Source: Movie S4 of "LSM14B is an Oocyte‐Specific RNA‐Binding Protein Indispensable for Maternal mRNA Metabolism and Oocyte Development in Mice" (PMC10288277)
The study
The authors catalogue RNA-binding proteins in mouse oocytes, then study one of them, LSM14B, using knockout mice, its mRNA and protein partners, and its location in the cell.

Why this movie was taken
It is a fluorescence-recovery-after-photobleaching (FRAP) test in a live early-stage growing oocyte isolated from a 6-day-old mouse. The oocyte was injected with mRNA for LSM14B tagged with the red fluorescent protein mKate and cultured for 12 h before imaging. Red is LSM14B-mKate; the caption calls the large bright spots P-body-like puncta. A rectangular region containing puncta was bleached with the laser; the white box probably marks this region. Single panel. The methods give 10 images before bleaching, then one every 2 s. The printed clock reads 0 s in the first frame and 114 s in the last; whether it counts the pre-bleach images is unclear. Scale bar 10 µm according to the movie caption.

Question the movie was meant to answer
How does LSM14B-mKate fluorescence in a punctum behave over time after it is photobleached?

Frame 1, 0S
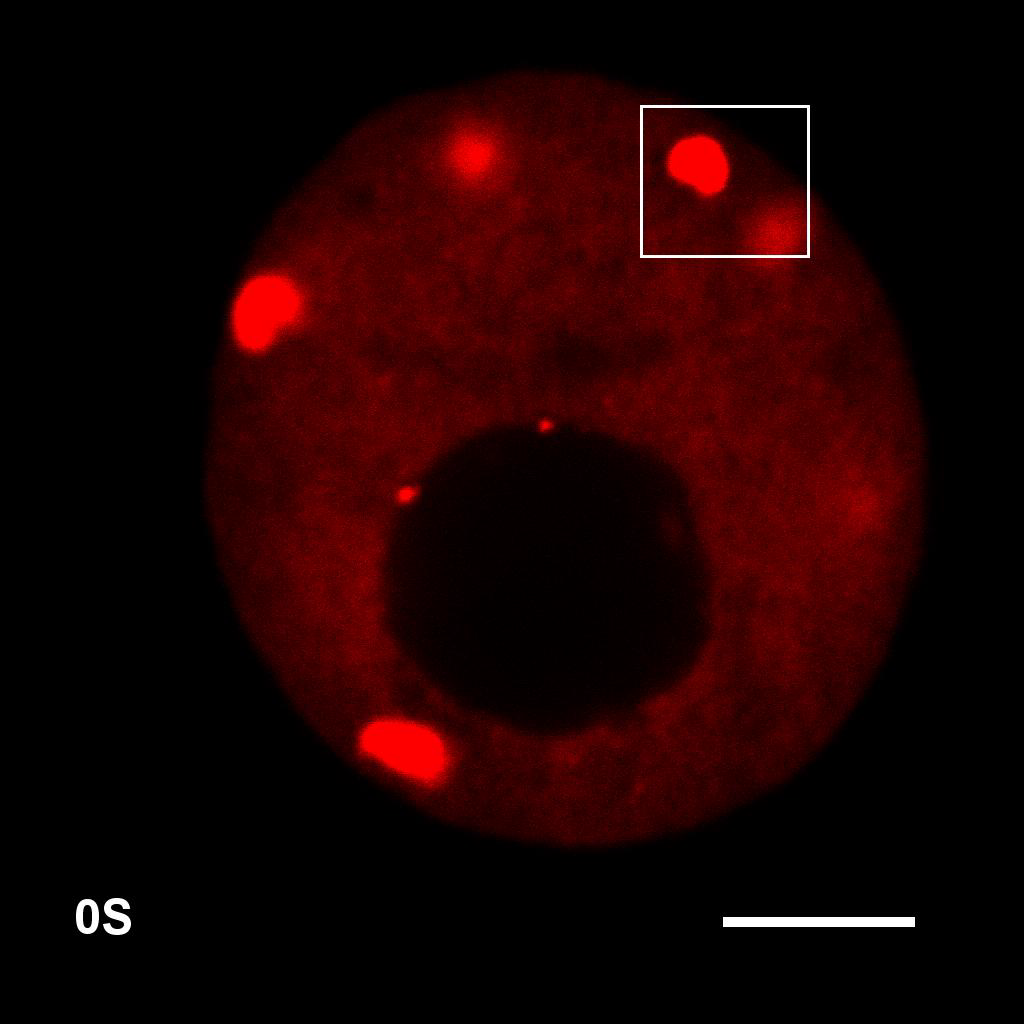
This growing oocyte, from a mouse 6 days old, is still transcribing and stockpiling maternal mRNA, much of which must be kept stable and untranslated for later. LSM14-family proteins are known from other work to bind partners such as DDX6 and 4E-T in mRNA-repressing complexes, which can condense into P-bodies. Here LSM14B-mKate is split between two pools: a dilute one throughout the cytoplasm, and a concentrated one in a few rounded or lobed puncta, roughly 3-5 µm across, lying mostly near the cortex. The lobed outlines could mean that smaller bodies have fused or merely touch. Fainter, blurred puncta are probably above or below the focal plane. The large nucleus (germinal vesicle) nearly excludes the protein, but two small foci sit at its edge, perhaps small RNA-protein assemblies near sites of mRNA export.

Bleaching will test whether molecules in a punctum exchange with the cytoplasm, as in a liquid-like condensate, or are held in a stable scaffold. The boxed cortical punctum is still as bright as the unboxed ones, so it appears unbleached. The large puncta look saturated, so their internal structure and true enrichment are hidden, and injected mRNA may have raised LSM14B above its normal level, enlarging them.

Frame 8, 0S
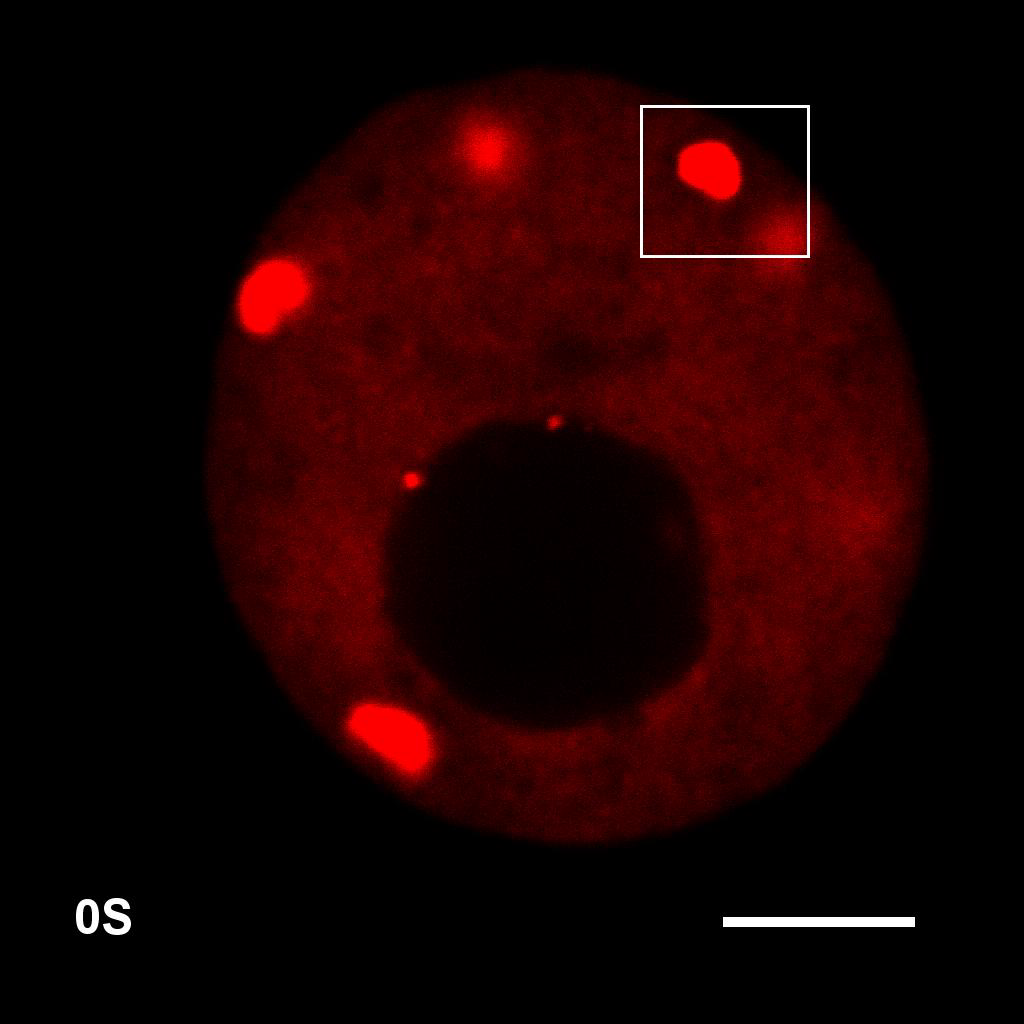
The oocyte turns slowly, carrying its LSM14B-mKate puncta around with no sign of directed transport. Cortical puncta on opposite sides and both perinuclear foci travel in the same circular sense, by roughly 3-4°, while keeping about the same spacing, and the cell outline stays almost in place. That nearly rigid turning suggests an isolated, unanchored oocyte rolling or settling in the dish. Cytoplasmic streaming is less likely, as it should shear the pattern. The foci move along the nuclear margin as though attached to or near the envelope, so the nucleus probably turns too.

The puncta neither fuse nor disperse. The boxed body looks slightly less lobed, but a small tilt or focus change could explain that.

The boxed punctum remains unbleached, and the clock has held at zero, so it evidently does not count these pre-bleach images. Imaging alone already appears to cost the cytoplasm about 3% of its fluorescence, and the upper perinuclear focus dims by about 14%, partly perhaps through focus. Saturation would hide any similar loss from the large puncta.

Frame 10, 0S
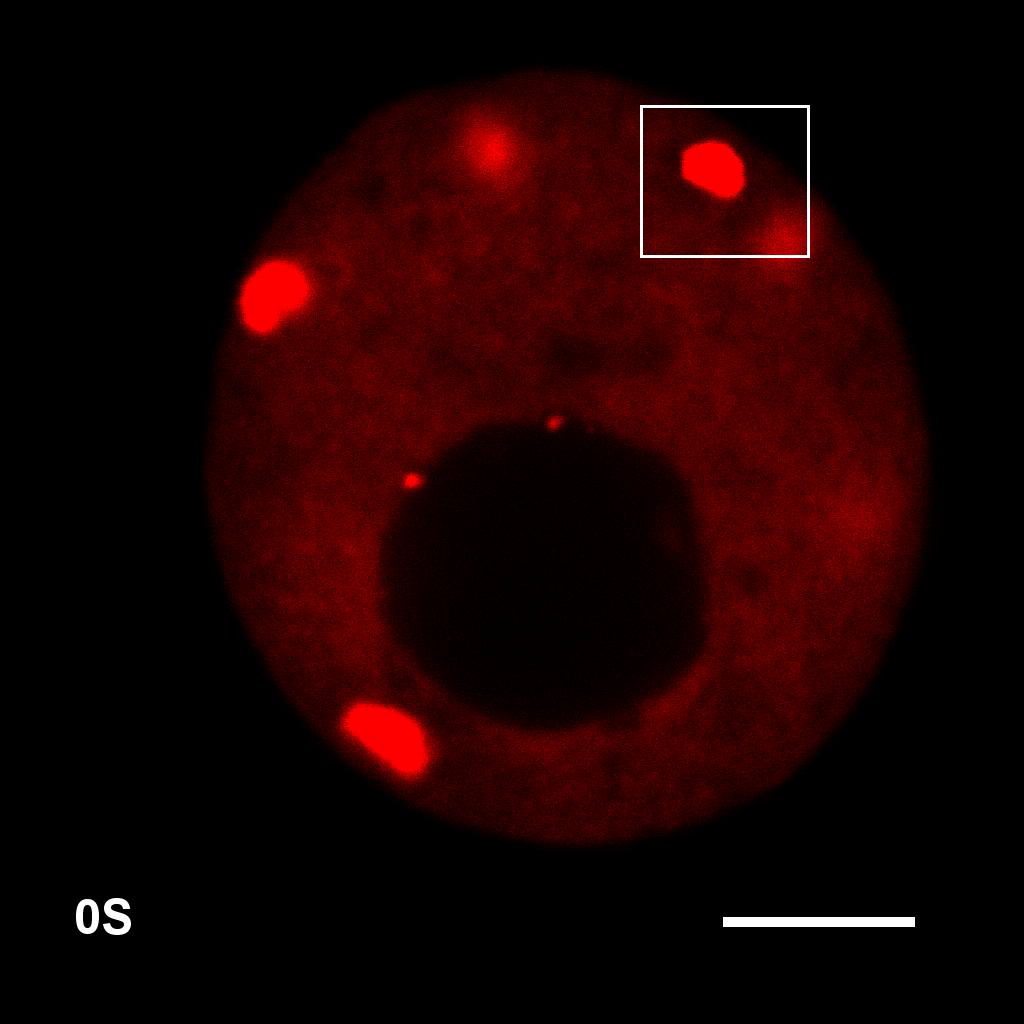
The oocyte is still at its pre-bleach steady state and keeps turning as a unit, now by only about another 1°. The cortical puncta above the nucleus shift one way and the one below it shifts the opposite way. The perinuclear foci barely move, as expected for structures nearer the centre of rotation, so they give little new evidence that the nucleus turns with the cell.

LSM14B-mKate stays divided between puncta and dilute cytoplasm. The in-focus large bodies keep their size, outline and brightness, and none fuses or splits. The blurred cortical punctum outside the box looks somewhat dimmer and more diffuse, most likely because it is tilting further from the focal plane rather than losing protein, since its in-focus neighbours show no matching loss.

The boxed punctum is still unbleached and lies well inside the box. Its stable brightness cannot yet reveal turnover: equal entry and exit of LSM14B would look the same as a static body.

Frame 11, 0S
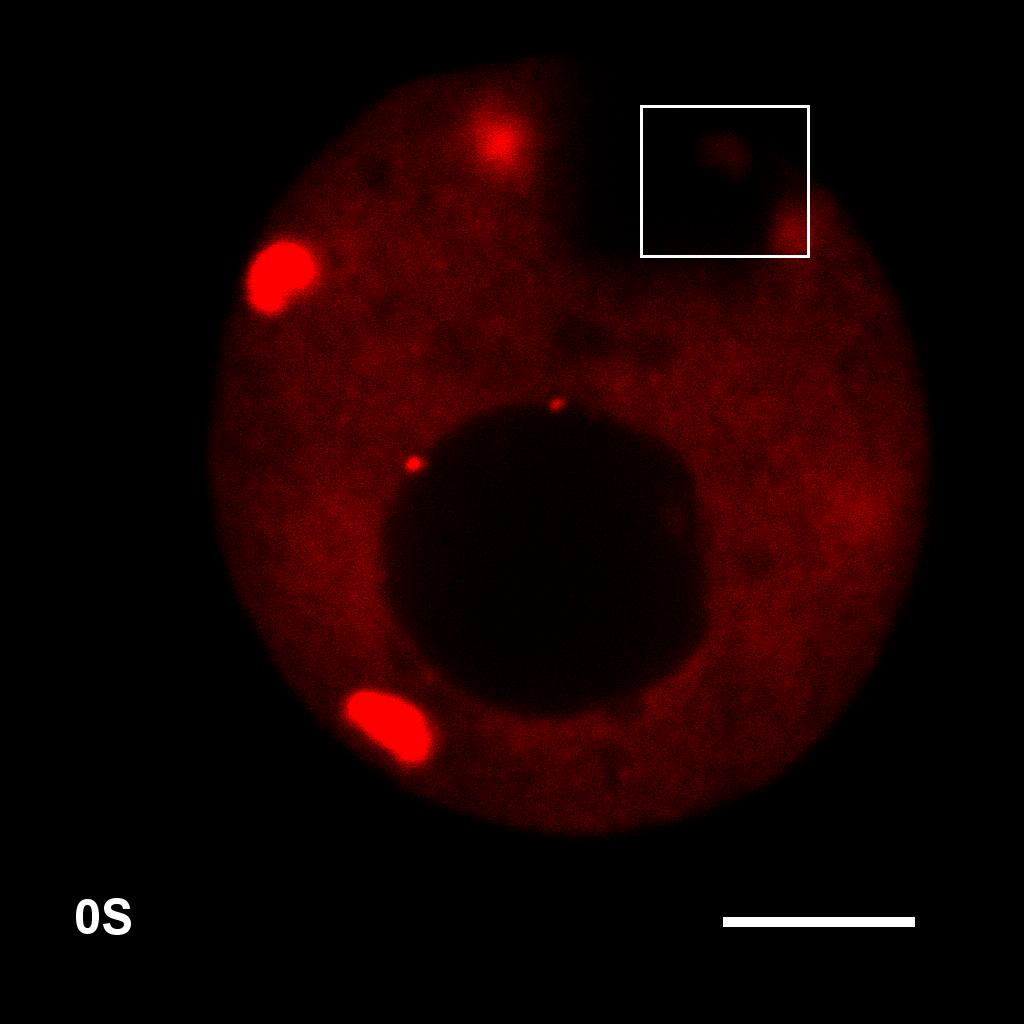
The laser has now bleached LSM14B-mKate in both pools: the boxed punctum falls from saturated to barely visible, and the cytoplasm around it goes almost fully dark. The punctum keeps a faint, similar outline, so the body itself probably persists with most of its fluorophores destroyed, though early re-entry of bright molecules could contribute to that residue. The blurred cortical body at the edge of the box loses about a third of its peak brightness, so it is only partly spared. Distant puncta and both perinuclear foci stay bright, making them useful references.

The cytoplasm falls to about half its former level some 5 µm past the box on the side facing the other blurred punctum, so the bleached area was probably larger than drawn. Its border there is spread over about 4 µm, and the cytoplasm farther toward the nucleus is already dimmer than before. Some mixing during the pulse, or a broad laser edge, would explain both; the unknown delay since bleaching prevents a choice. Recovery of the punctum may therefore be limited by its depleted surroundings as well as by exchange.

The whole oocyte, nucleus included, has shifted by roughly 1 µm.

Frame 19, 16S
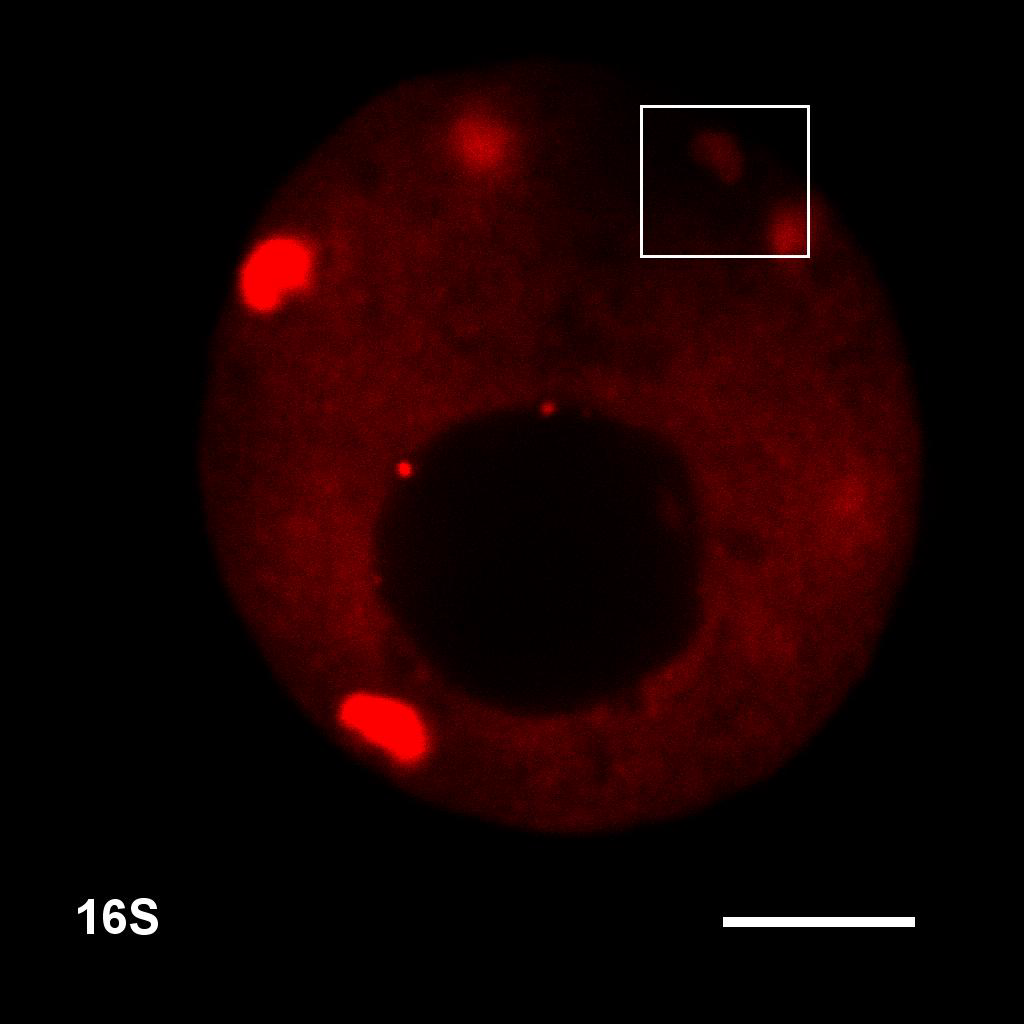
Unbleached LSM14B-mKate is mixing into the bleached cytoplasm, and the boxed punctum starts to recover, rising to about 1.7 times its just-bleached brightness though still faint. The border of the dark zone has become a shallow gradient reaching toward the nucleus: its inner part fills as formerly bright cytoplasm beyond it dims. That two-way exchange is what diffusion predicts, rather than new synthesis. The rate of filling matches a diffusion coefficient of roughly 0.5 µm²/s, slow for a free protein and consistent with, though not proof of, large mRNA complexes.

The punctum becomes gradually brighter and clearer, with its outline kept, so some bright LSM14B has probably entered the surviving body. Yet it remains far below its saturated neighbours, and its surroundings are still depleted, so supply and slow exchange cannot be separated. Focus may contribute: as the oocyte drifts and turns slightly, the blurred body at the box edge brightens while the other blurred cortical body fades.

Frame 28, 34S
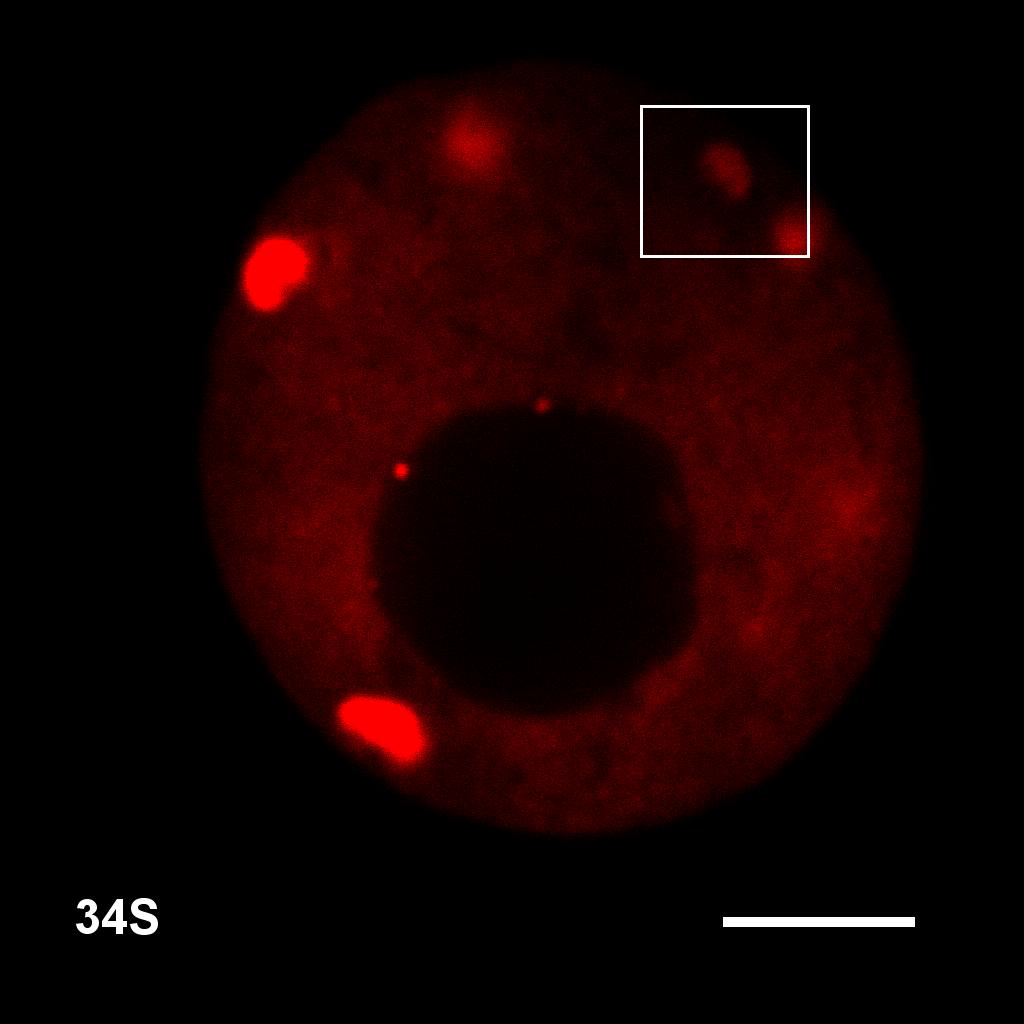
LSM14B-mKate continues to enter the bleached punctum at a nearly constant rate: over these 18 s the body brightens by about half while keeping its lobed outline, and at 34 s is still far dimmer than the saturated, unbleached bodies. The cytoplasm beside it has roughly doubled in brightness as the dark zone blends into the rest of the cell, but has regained only about 40% of its pre-bleach level. Supply therefore remains short and could account for much of the slow recovery. Slow exchange, or a fraction held in place by RNA and partner proteins, may also contribute, but saturation hides the original level of the punctum, so the two cannot yet be weighed.

The puncta no longer move as one rigid in-plane pattern. The boxed body and the other blurred cortical body separate by about 1 µm, while the in-focus cortical bodies barely move, the perinuclear foci shift slightly and the upper one dims. Out-of-plane rolling or slight cytoplasmic rearrangement could explain this, so focus may account for part of the recovery.

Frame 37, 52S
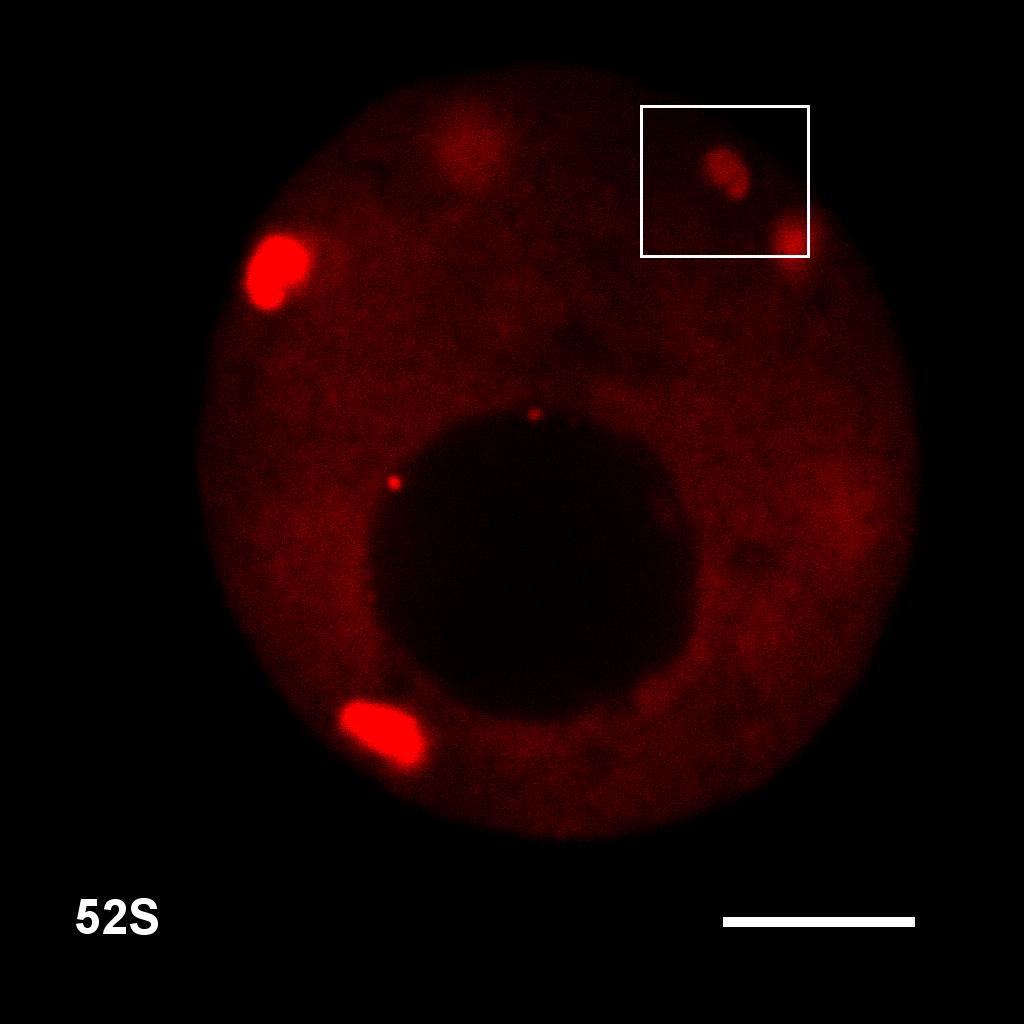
LSM14B-mKate is still entering the bleached punctum at much the same rate as before: over these 18 s the body brightens by about a third, yet remains well below the saturated, unbleached bodies. The cytoplasm beside the punctum has crept up to about half its pre-bleach level and stays dimmer than across the cell, so limited supply still contributes. The body's outline and sharpness hardly change, so focus is unlikely to explain most of the gain. Both lobes brighten together with no obvious bright rim advancing inward, which weakly suggests that entry, rather than mixing inside the body, sets the pace, although blur could hide a rim. The notch between the lobes is clearer and has not rounded off, as expected for a viscous or gel-like body, or for two touching bodies.

The perinuclear foci move together by roughly 0.7 µm, keeping their spacing, and the nuclear margin shifts the same way while the large cortical puncta barely move. This supports attachment of the foci near the envelope and suggests that the nucleus shifts or turns partly independently of the cortex, though slight rolling could contribute.

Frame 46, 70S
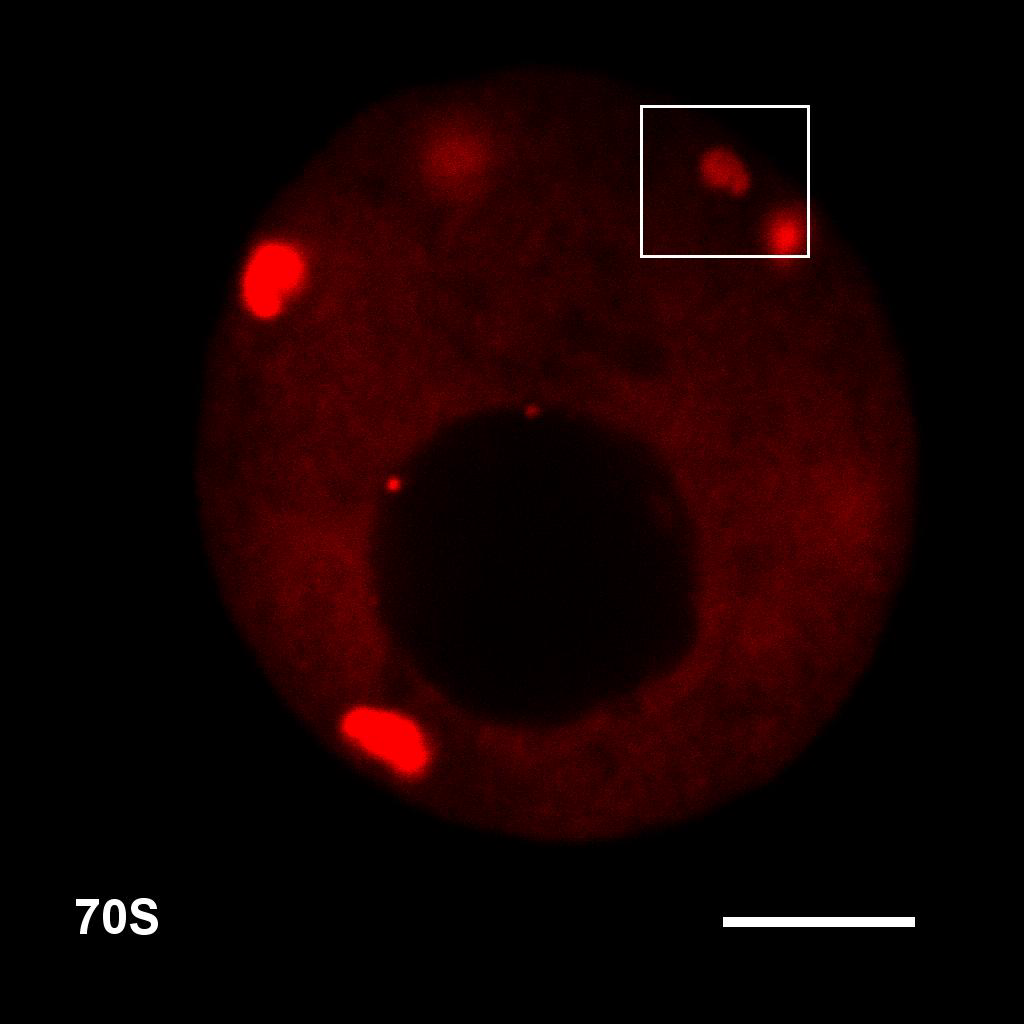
LSM14B-mKate keeps entering the bleached punctum: over these 18 s the body gains about another fifth in brightness, only a little more slowly than before, and is still well below its saturated neighbours. The cytoplasm beside it hardly changes, at about half its pre-bleach level, so the punctum is now concentrating protein from a nearly steady supply. That makes exchange at the body, rather than refilling of its surroundings, a more likely limit on the pace, perhaps because RNA and partner proteins hold LSM14B for tens of seconds or longer. No plateau is visible yet.

The punctum keeps its notch, but one lobe now looks smaller, more likely from tilt than remodelling. The neighbouring body at the box edge becomes sharper and much brighter, probably by moving into focus, so focus alone can mimic recovery here; the bleached body, however, keeps its area and edge sharpness. The cortical puncta turn by unequal amounts, mostly in the sense opposite to the turn before bleaching, while the perinuclear foci barely move, consistent with an oocyte that turns and rolls slightly.

